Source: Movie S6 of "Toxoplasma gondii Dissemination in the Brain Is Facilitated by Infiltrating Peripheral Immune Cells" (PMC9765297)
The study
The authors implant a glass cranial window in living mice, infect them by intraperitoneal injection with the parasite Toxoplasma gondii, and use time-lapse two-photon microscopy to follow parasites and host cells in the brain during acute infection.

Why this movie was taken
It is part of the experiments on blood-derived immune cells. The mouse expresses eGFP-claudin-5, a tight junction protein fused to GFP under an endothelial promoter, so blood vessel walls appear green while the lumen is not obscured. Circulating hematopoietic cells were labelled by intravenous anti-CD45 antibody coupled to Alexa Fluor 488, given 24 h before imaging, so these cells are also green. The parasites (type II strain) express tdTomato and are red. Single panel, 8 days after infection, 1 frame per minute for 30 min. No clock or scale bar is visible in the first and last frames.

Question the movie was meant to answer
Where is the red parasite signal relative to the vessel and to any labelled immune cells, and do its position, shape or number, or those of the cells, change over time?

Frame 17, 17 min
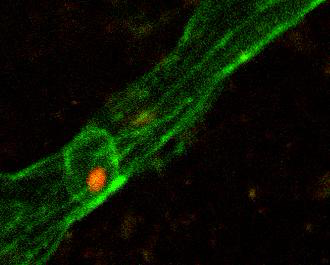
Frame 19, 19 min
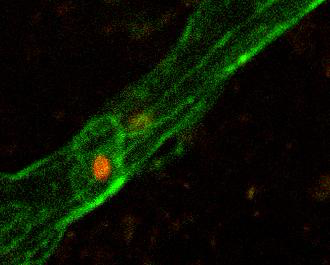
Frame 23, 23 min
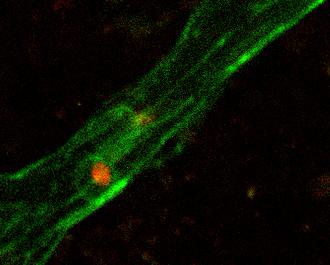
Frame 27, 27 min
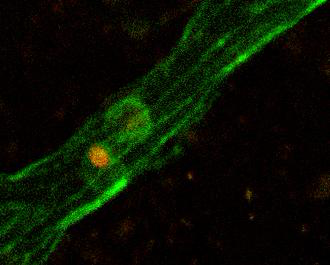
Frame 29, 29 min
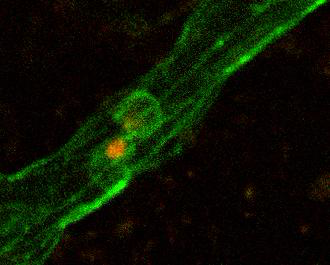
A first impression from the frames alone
One parasite-bearing contour becomes two rounded compartments, with the parasite at the narrowing and then in the rear one. Seen: one ring is nearly closed at 12 min and taller at 17 min. At 20-21 min two rounded outlines meet at a narrowing occupied by the tdTomato body. By 28-30 min a smaller ring leads and the parasite lies in a fainter compartment behind it. Inference: possible causes are a leukocyte stretching over a stuck rear, two overlapping cells separating, pinching off of a parasite-containing fragment, or (more speculatively) division of the host cell, which the notes did not consider. Rounding, elongation and constriction over about 10 min would suit division, but the flattened band at 22-25 min suits it poorly. If there are two cells, the parasite could have been in the rear one throughout, so the clear ring would be a neighbour and not the carrier.

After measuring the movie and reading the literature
Infected blood cell appears to split in two
Inside a brain blood vessel, one round immune-cell outline carrying Toxoplasma narrows in the middle and becomes two smaller round outlines, the parasite ending in the trailing one; the paper itself already calls this an apparent rare cell division, which the movie cannot prove.

What decides between division and two overlapping cells, a nuclear label or the original z-stack, is not available here. This is one event, in one cell, in one movie. The other three movies opened show no comparable host membrane and cannot test repetition.

Immune cells crawling inside brain vessels may carry Toxoplasma into the brain. In this movie one such cell, outlined in green with one bright red parasite body, changes from one round outline into two. The first reader offered several causes and marked division as the more speculative.

The observation holds. For 16 frames there is one nearly circular outline about 11 um across. At frame 17 it lengthens, at frames 19-22 it is a figure-eight, and by frames 28-30 there are two outlines. The lobes in frames 20-21 are about 9.1-9.5 and 8.4 um; as spheres they add up to about the first cell's volume. The parasite sits at the waist in frames 20-21 and wholly in the rear lobe by frames 23-24. Drift and the brightness step do not explain this.

The cause is less certain. I see no second outline before frame 17. But when I repeated the hidden-cell test with a ring of the right size, an added rim of rear-lobe strength was found at all positions in six of nine frames, while a weaker one was often missed; and the real interior signal was already that strong in six of nine frames. A second cell is therefore not excluded. Other results also speak against a simple equal split: the rear rim is dimmer, the moving green signal drops at the split, with a confounded background, and the front lobe flattens in frames 22-25. A single stretched cell is disfavoured, because the last Fig. 5C tile, about six minutes past the movie's end by parasite position, shows two separate outlines. I put division at about 50% and two cells at about 37%.

The front outline cannot be called parasite-free: a dim orange patch, present ahead of the cell from the start, overlaps it in frames 26-29.

The source paper already reports this: Fig. 5C and Movie S6 show 'what appeared to be a rare cell division event'. The nearest other work I opened shows one-sided inheritance of yeast by dividing macrophage-like cells in culture and disturbed cytokinesis in T. gondii-infected endothelial cells. What is added here is measurement, a caution about two cells, and the filmstrip offset.

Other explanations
Two overlapping cells separating, about 37%. For: unequal rims, flattened motile front lobe. Against: both must fit one smooth 11 um outline for about 16 min. A rerun with a ring of the real lobe size detects an added rim of 1.6 at 8 of 8 positions in 6 of 9 frames (5-7 of 8 in frames 12-14), but a rim of 0.7 at only 1-8 of 8. Moreover the unaltered interior already reaches 1.7-2.7 in 6 of 9 frames, as strong as the later rear rim; only frames 5, 7 and 15 fall below 1.6. Parasite bleed-through and the bright junction may cause this, but a second cell is not excluded.
Pinching off of a parasite-bearing fragment, about 7%: the rear body is nearly as large as the front.
One cell stretched over a stuck rear, about 5%: disfavoured by the last Fig. 5C tile.
Display, drift or focus artefact, about 1%.

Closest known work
PMC9765297 (source, opened): same event, same proposed explanation; nothing new in kind is left. Added here: size measurements, the parasite's position by frame, the filmstrip offset.
PMC2535564 (opened by keyword): macrophage-like cells dividing in culture with yeast; all-or-none inheritance described. Differs in microbe and in vitro setting.
PMC6715697 (opened by keyword): T. gondii impairs cytokinesis in cultured endothelial cells, some binucleate infected cells forming two daughters. Differs in cell type and setting.
PMC11997185 (opened by keyword): parasitized phagocytes sequestered in cortical capillaries; no passage on division found.
PMC10996137, PMC2946958, PMC4102563: search results only, not opened.

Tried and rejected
First hidden-ring test injected a 6 um ring, too small for an 8.4 um lobe, and failed at frame 12; replaced by a check, which weakened the case against two cells. Its 15% detection margin was my choice. Front-lobe fits in frames 22-24 and 27 and first rear fits in frames 28-30 locked onto wrong edges; front ones discarded, rear refitted. The patch tracker in a check picked up the parasite itself in frames 28-30, so the red-channel view is used there. 'Parasite-free sister' was dropped. Searches for intravascular leukocyte division found no direct match in a limited index.

